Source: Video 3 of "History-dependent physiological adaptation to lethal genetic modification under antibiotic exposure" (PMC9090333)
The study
The authors delete an antibiotic resistance gene in living Escherichia coli with blue light and follow single cells for days in a microfluidic "mother machine". In strain YK0083 the chromosomal gene for chloramphenicol acetyltransferase fused to mCherry (mCherry-CAT) lies between loxP sites; blue light activates a split Cre (PA-Cre) that excises it. CAT inactivates chloramphenicol (Cp).

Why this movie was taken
It follows cells that lost the gene before and after the drug is withdrawn. Two growth channels are side by side, labelled by how the authors classed the lineage under Cp: left "Growth-halted", right "Growth-restored". Phase contrast is grey; mCherry-CAT fluorescence is red. The cell at the closed end of each channel is the one monitored. M9 medium with 15 µg/mL Cp ("+ Cp") flows until t = 0 min, 72 h after the 30-min blue light, then drug-free medium. The printed clock runs from -1440 min to 1192 min in the frames supplied; the interval between movie frames is not stated. Scale bar 5 µm.

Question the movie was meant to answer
How do growth and division in each of the two lineages compare before and after Cp is removed?

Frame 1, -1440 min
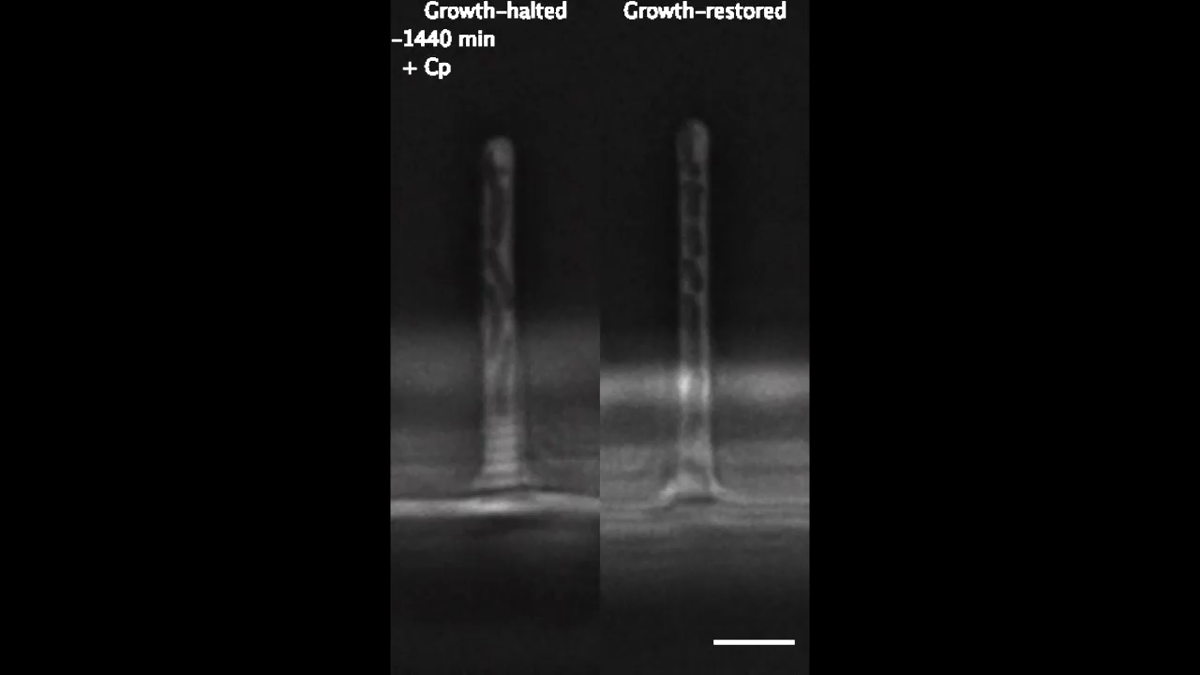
The system is two files of *E. coli*, each pushed along a dead-end channel by its own growth. The cell at the closed end stays put, while its descendants are displaced toward the open end and washed away by the medium. Chloramphenicol enters these cells and binds the large ribosomal subunit, blocking peptide-bond formation. CAT normally protects them by acetylating the drug with acetyl-CoA. Once Cre excises the gene, no new CAT can be made, but inherited enzyme persists until growth and division dilute it, so resistance should fade over generations rather than vanish at once. Drug withdrawal will test whether each lineage's translation machinery can still support growth and division.

This frame is 48 h after blue light, with 24 h of drug still to come. Neither file shows detectable mCherry-CAT, consistent with gene loss and dilution of the old protein, although a residue below detection is possible. The growth-restored channel holds a file of short cells, roughly 2–3 µm long, with clear boundaries between neighbours, as expected if division has kept pace with elongation. Cells in the growth-halted channel look more irregular, some lying obliquely, and their boundaries are harder to trace. One frame cannot show growth rate, so the labels remain the authors' classification for now.

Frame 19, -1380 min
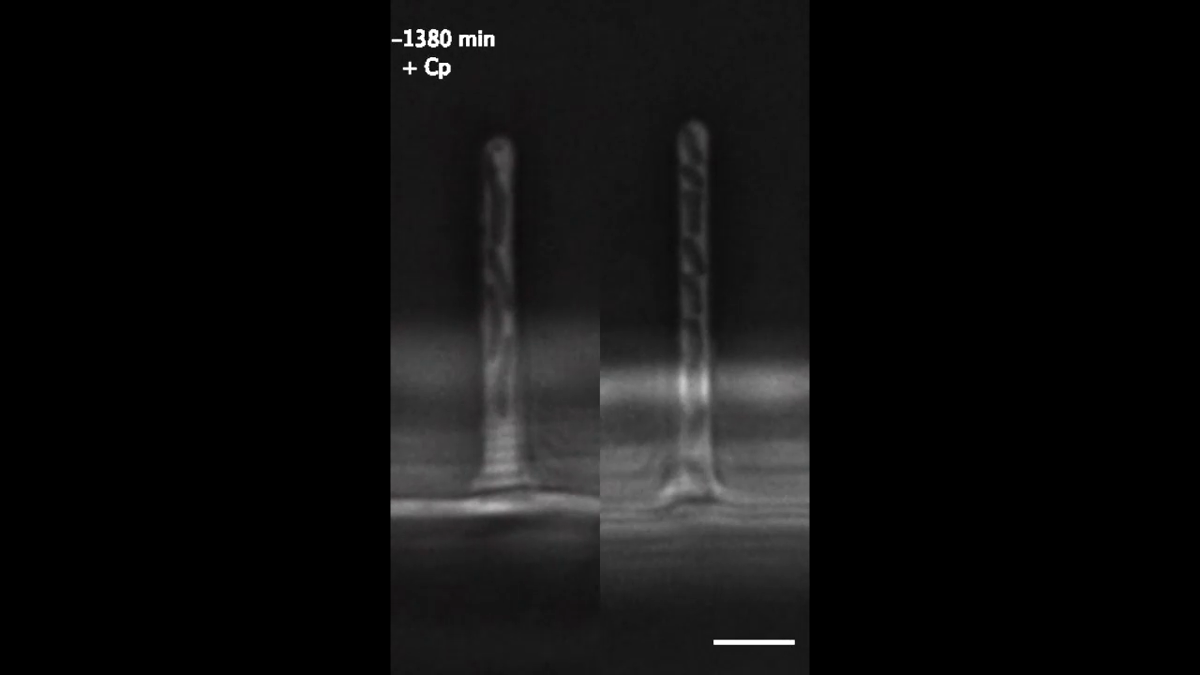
The growth-restored lineage is still growing slowly in chloramphenicol. Its cells move toward the open end while the closed end stays occupied, and one cell's rounded pole passes through the zone nearer the mouth between -1412 and -1388 min. Such movement is what elongation deeper in the file would produce. A short compartment also becomes distinct beside the monitored closed-end cell early in the hour, which could be a new daughter or simply a tilted neighbour coming into view.

The growth-halted rods keep the same oblique arrangement throughout, with no clear displacement or division, now supporting their label for this hour at least. Only one thing moves there: a small dark body in the pale space beside the innermost rod changes place in almost every frame, wandering over about 2 µm without a trend. That is how a loose particle jostled by diffusion behaves, so this space probably holds fluid, perhaps from a lysed cell, and the innermost rod along the side wall is the cell to watch.

Neither file shows detectable mCherry-CAT, so visible enzyme does not explain the difference. Enough ribosomes in the restored lineage probably escape inhibition to support biosynthesis, perhaps through physiological adjustment; traces of CAT or reduced drug accumulation remain alternatives. The halted rods could be dormant or dead.

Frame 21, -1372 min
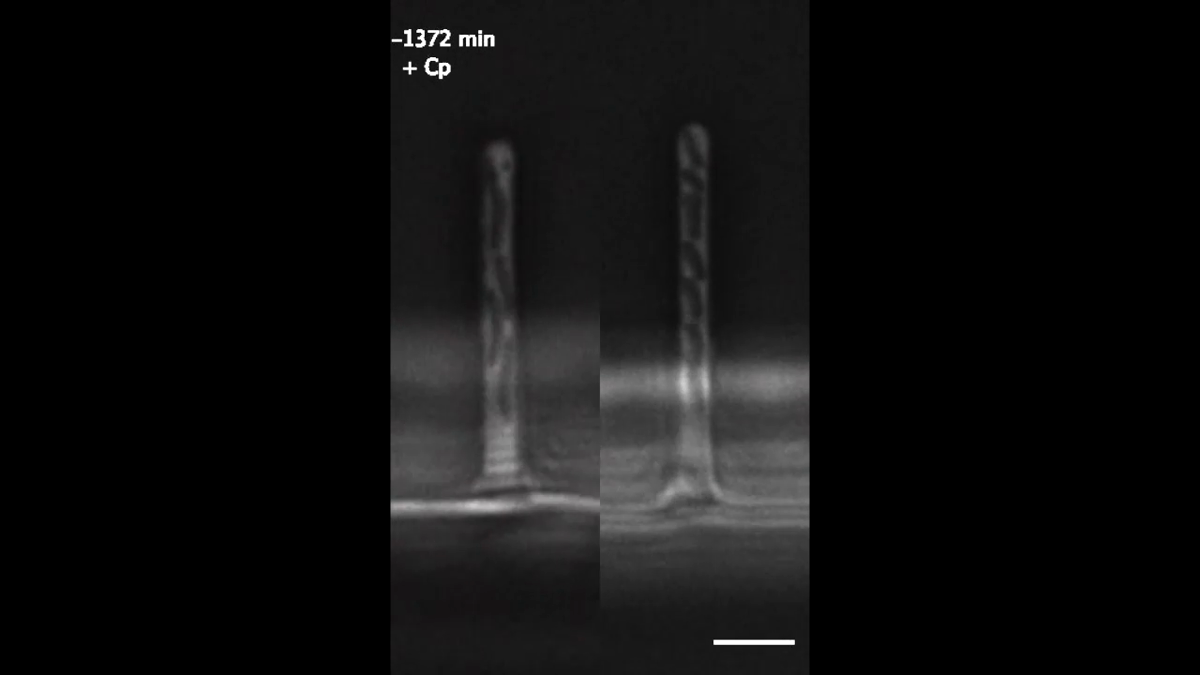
Neither lineage grew or divided measurably in these eight minutes. In the growth-restored file, the monitored cell and its neighbours keep the same lengths, tilts and boundaries. The slight shift toward the mouth is shared by the closed end and by the other channel, so it is stage drift rather than pushing by elongating cells. The outline nearest the mouth becomes less distinct, which could mean an outer cell moved or washed out, but optical contrast there is too poor to tell.

This pause does not contradict the slow growth inferred earlier. If partially inhibited ribosomes set a doubling time of several hours, a 2–3 µm cell would lengthen by less than about 0.1 µm in this interval, too little to see.

The halted cells keep their oblique arrangement, but over so short a time stillness does not separate the two lineages. mCherry-CAT remains undetectable in both.

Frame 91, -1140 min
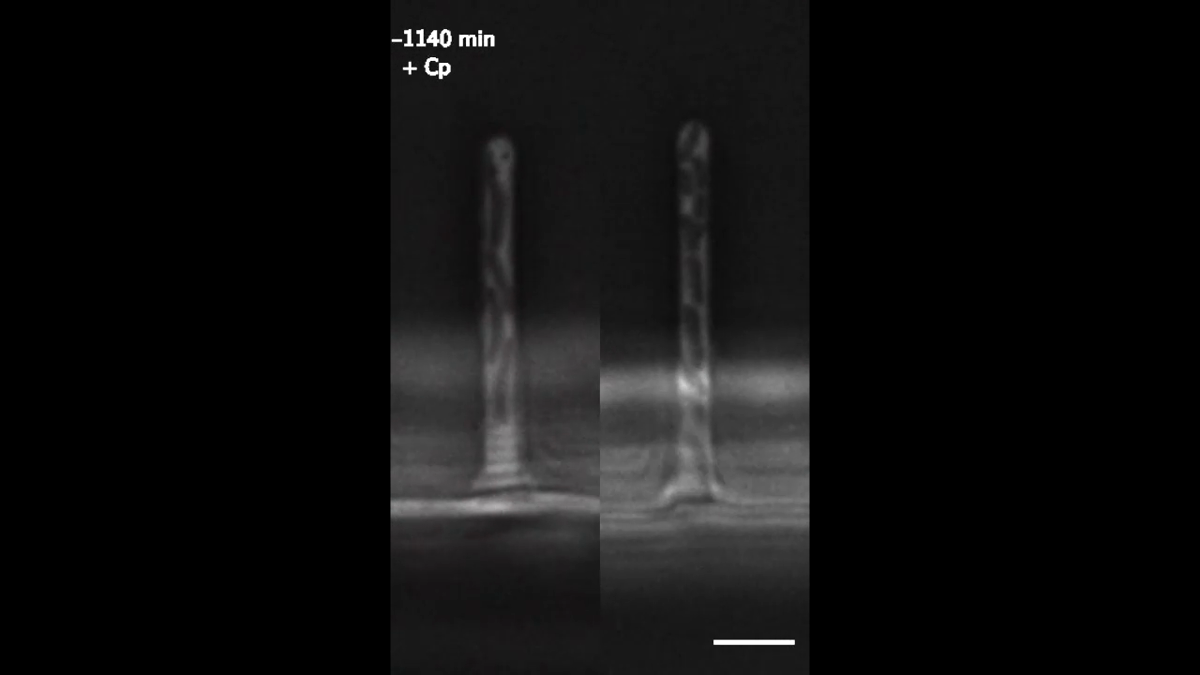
The growth-restored lineage keeps elongating, and almost certainly dividing, in chloramphenicol. Over nearly four hours its cell boundaries travel outward and cells enter and leave the zone near the mouth, yet the closed end stays occupied and the cells stay short. If cells elongated without dividing, the file would fill with filaments. The clearest septum forms in the third cell, which lies lengthwise about 4.5-7 µm from the closed end: a boundary appears across its middle between -1348 and -1320 min, and the two halves then move outward together. The monitored cell looks shorter after -1192 min, but the inner cells flip their tilt at that moment, so this change need not be a division. Continued growth and division imply that enough ribosomes are translating to supply envelope-building and division proteins.

The halted rods keep the same oblique arrangement. Their inner boundaries shift by less than 0.2 µm while those of the restored file shift by more than 1 µm, so here near-stillness does separate the lineages. Their outlines persist without visible lysis, which fits either arrested or dead cells. mCherry-CAT remains undetectable in both files, so renewed CAT production is an unlikely cause of the restored growth.

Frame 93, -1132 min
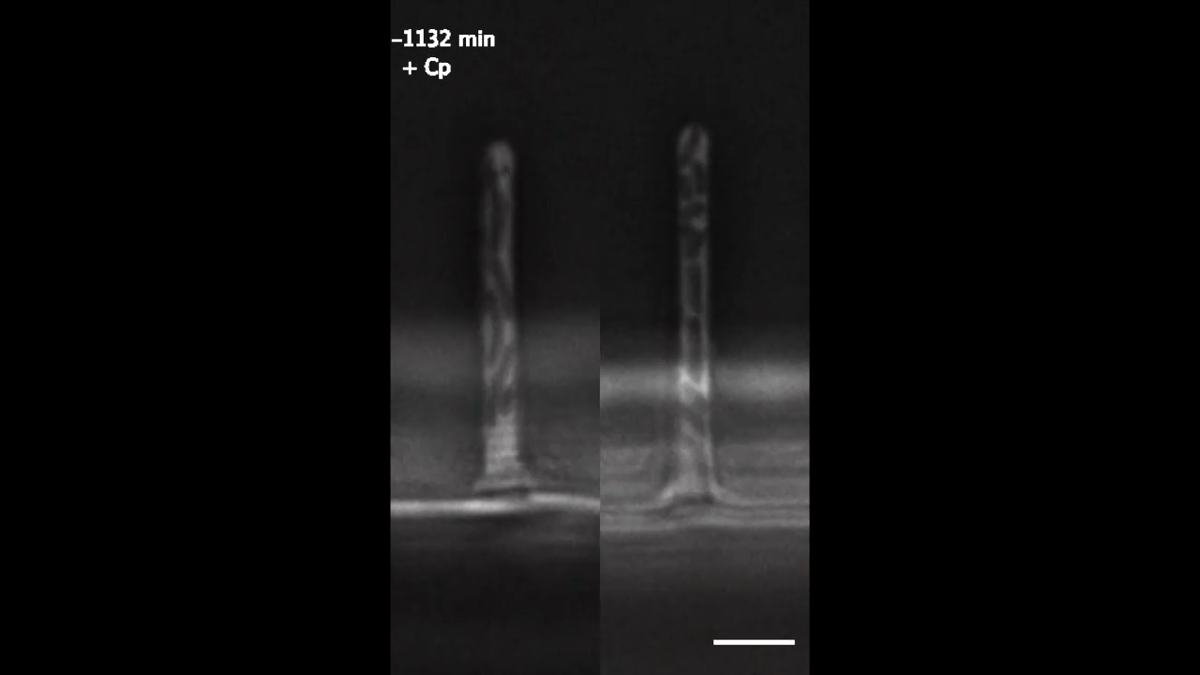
The growth-restored file is probably still being pushed toward the mouth, but no division can be assigned in eight minutes. Boundaries in the middle of the file sit slightly nearer the mouth, by a little more than the shift of the closed end, and the outlines of cells nearest the mouth rearrange. Although each cell elongates too little to see in this time, the increments add up along the file: a doubling time of about four hours would displace the outer cells by a few tenths of a micrometre. A boundary a few micrometres from the monitored cell becomes clearer, which could be a septum or just a short cell settling upright.

The monitored halted cell and most of its file are unchanged. Only the outermost edge, next to the apparently cell-free stretch by the mouth, becomes slanted. An outer cell may have tilted passively in the flow, which requires no growth. mCherry-CAT remains undetectable in both lineages.

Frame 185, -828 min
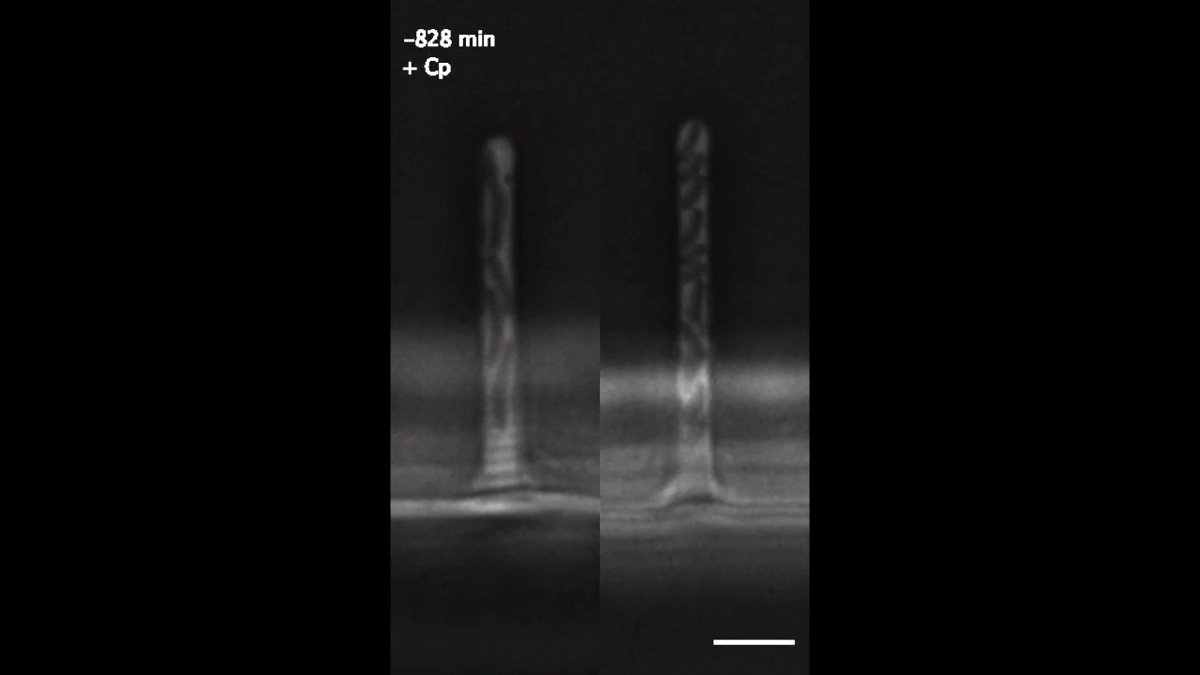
The growth-restored lineage keeps producing cells in chloramphenicol. Over five hours nearly every boundary in its file is replaced, an outer cell extends into the zone near the mouth around -980 min and is gone by -932 min, yet the closed end stays occupied. Some of this is sliding: between -1004 and -944 min cells in the middle of the file move out by more than 3 µm, far too fast for growth. But sustained replacement without a widening gap requires new biomass, so translation in these cells is slowed rather than stopped.

The cells now lie as closely spaced oblique bands, especially in the inner half. Rods narrower than the channel can tilt and pack this way under the pressure of growing neighbours. Some of these spacings are therefore cell widths, so divisions cannot be counted here.

The halted lineage's innermost rod and its neighbours are almost unchanged, shifting by about 0.1 µm. The slanted outer edge comes and goes, which favours passive wobbling, although the outermost pole also ends about 0.3 µm nearer the mouth. mCherry-CAT remains undetectable in both files.

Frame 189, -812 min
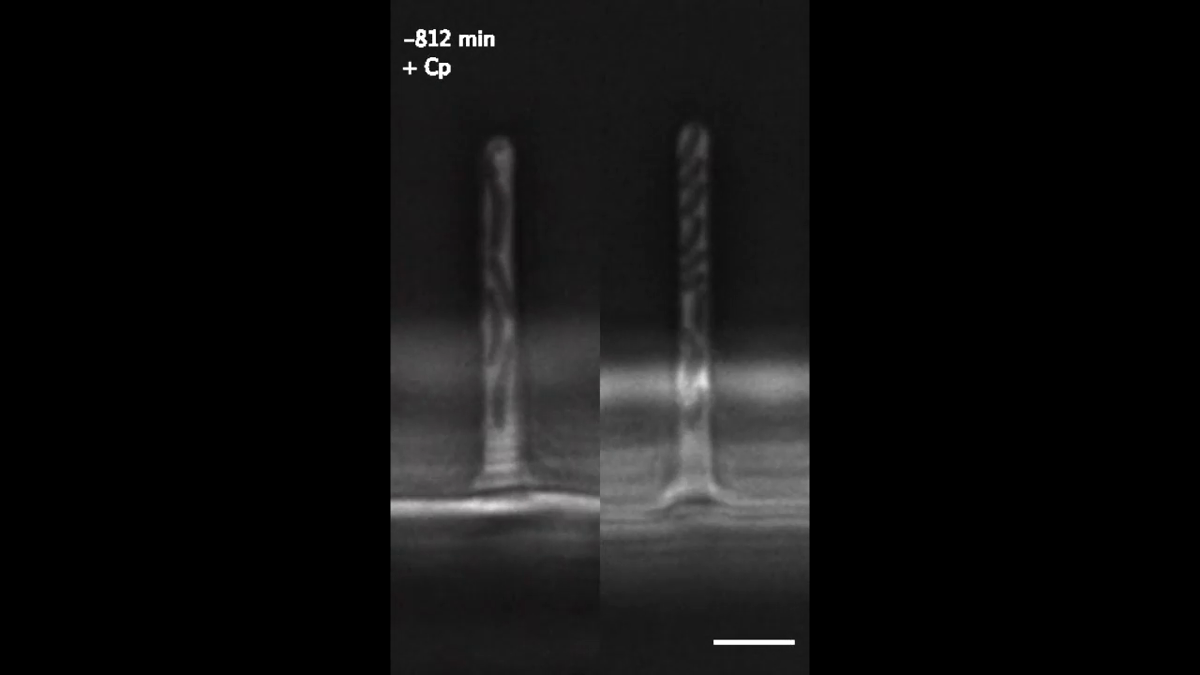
The growth-restored lineage is probably still adding biomass slowly, but 16 minutes is too short to assign a division. After allowing for the drift shared with the closed end, the boundary where the tightly packed inner cells meet the first lengthwise-lying cell sits perhaps 0.3-0.4 µm nearer the mouth. Spread over about 10 µm of cells, that would fit a doubling time of several hours, in line with partly inhibited ribosomes, though the shift is close to the measurement limit. The inner cells also settle into a more regular oblique stack. Growing neighbours may be pressing them into it, but tilting alone would look the same and needs no new material.

The monitored halted cell and its neighbours keep their shapes and positions. The outermost cell's rounded pole becomes clearer without measurable advance, so it has more likely settled or come into better focus than grown. mCherry-CAT remains undetectable in both lineages.

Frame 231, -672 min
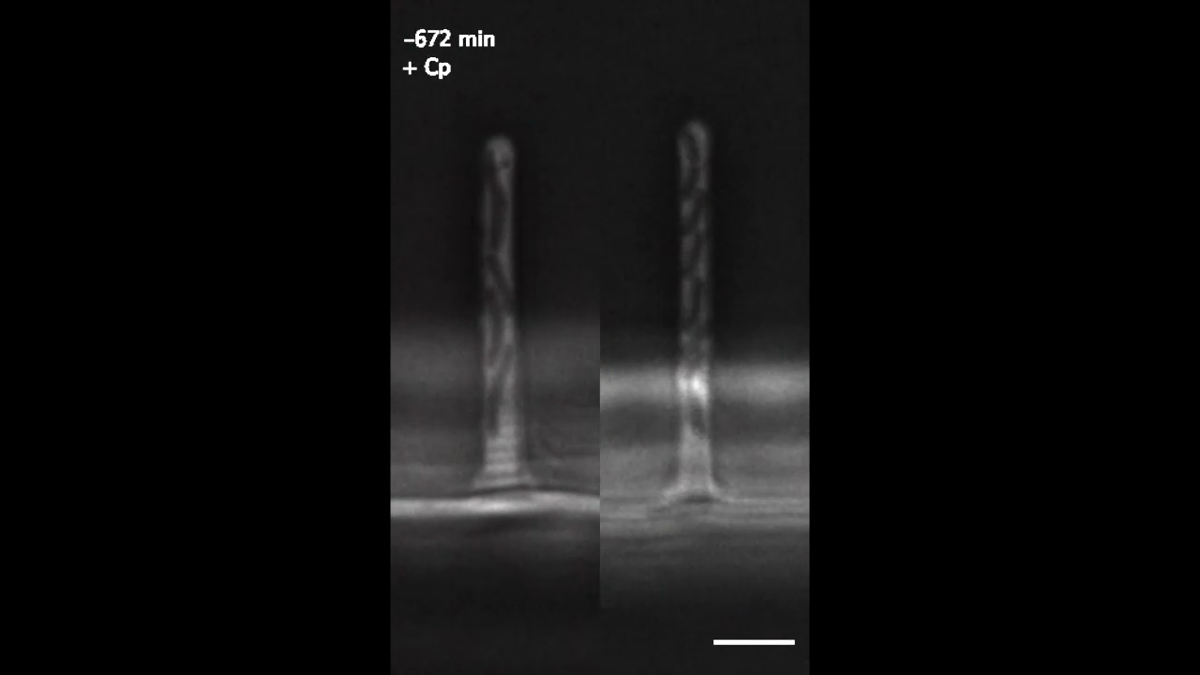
The growth-restored lineage is still elongating slowly in chloramphenicol, and now one cell can be followed. The first lengthwise-lying cell beyond the packed inner stack moves steadily toward the mouth, roughly 2 µm by -720 min and about 3 µm by -692 min, while the closed end stays put and the file behind it stays filled. Cells occupying about 10 µm have thus gained some 20-30%, suggesting a doubling time near 5-6 h, as partly inhibited translation would allow. This strengthens the small shift reported last time.

The estimate is rough because repacking also moves cells. From about -748 min the monitored cell swings from oblique to more nearly lengthwise, and its neighbours follow by the end. Reorientation alone can lengthen a file, and with overlapping cells no septum can be assigned.

The halted lineage's innermost rod and its neighbours hold their positions. The outermost edge tilts back and forth, and its pole ends perhaps 0.3 µm nearer the mouth, which could be creeping, sliding or a very slow elongation of that one cell. mCherry-CAT remains undetectable in both files.

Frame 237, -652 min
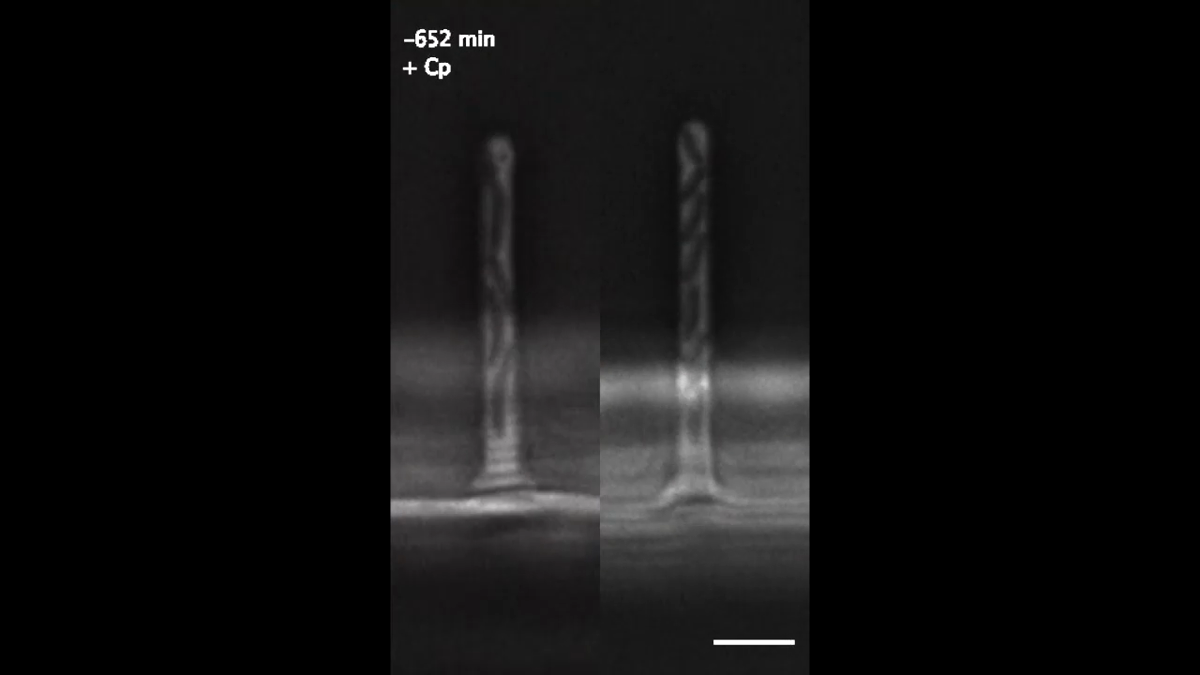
The growth-restored cells mainly repack during these 20 minutes; no division can be assigned. The monitored cell, nearly lengthwise through -660 min, lies oblique again by -652 min, and the next few cells become a more regular slanted stack. Such a quick reversal is far too fast for growth at a doubling time of several hours. It more likely reflects narrow rods sliding past one another in a channel wider than they are, perhaps under pressure from their slowly elongating neighbours. The lengthwise cell beyond the stack shows no clear advance, which is compatible with slow growth. The earlier 5-6 h estimate should be held more loosely, since reversible tilting can change file length without new biomass.

The halted lineage briefly blurs through defocus, then reappears with its inner cells in the same arrangement; only the outermost cell's tilt changes, as before. The faint, field-wide background rise during the blur is not confined to cells, so it is no evidence of mCherry-CAT, which remains undetectable in both files.

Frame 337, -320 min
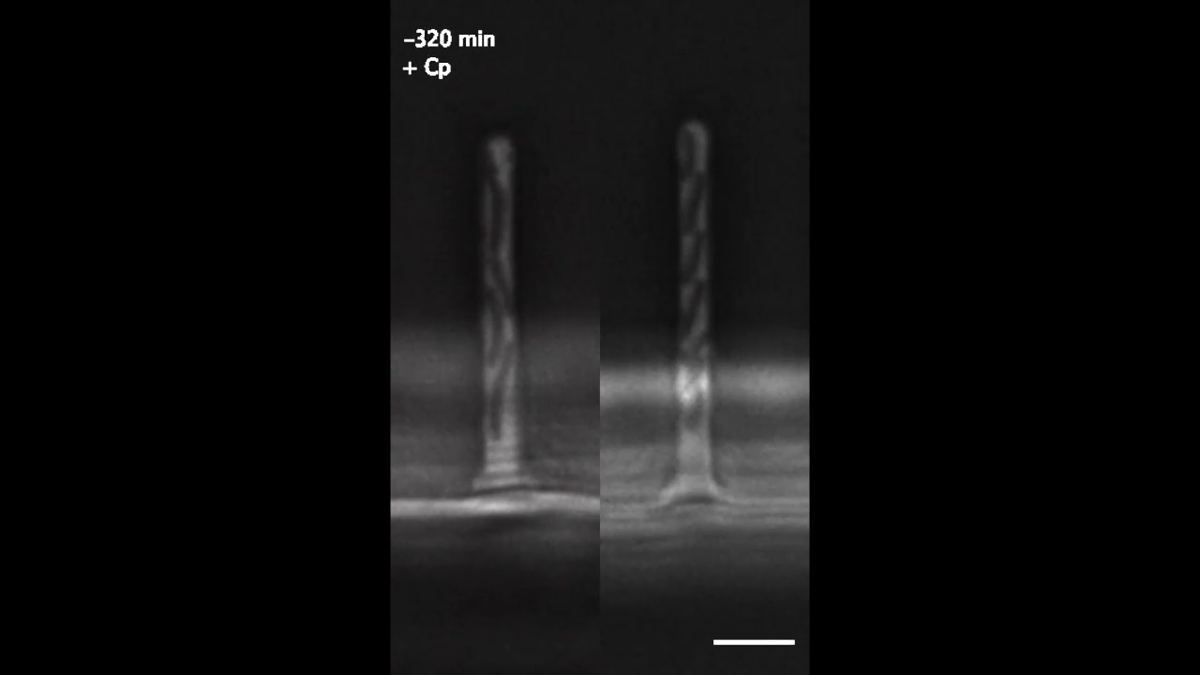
The growth-restored lineage continues to renew its file in chloramphenicol. Over five and a half hours, the inner slanted stack gives way to a lengthwise cell just beyond the monitored one, from about -600 to -488 min. Between -488 and -460 min the monitored cell, which had reached about 4 µm, is replaced by a compartment of about 2.5 µm with a neighbour of similar length, possibly a division, though the cells straighten at the same time. Repacking clearly contributes throughout. Still, a file that stays full while losing outer cells needs new biomass, as slowed but continuing translation would provide.

mCherry-CAT-bearing bodies appear outside this channel's mouth, one at -600 min and another that stays lodged there from -428 to about -388 min. They are probably unexcised cells washed in from other channels, since no cell in this file shows signal. They show that mCherry-CAT can be detected here, making its absence from both lineages more meaningful, though traces remain possible.

The halted rods end in nearly the same arrangement. A slight distortion of one inner cell at -488 min reverses, so it is not evidence of growth. The outermost pole creeps another 0.3 µm or so toward the mouth.

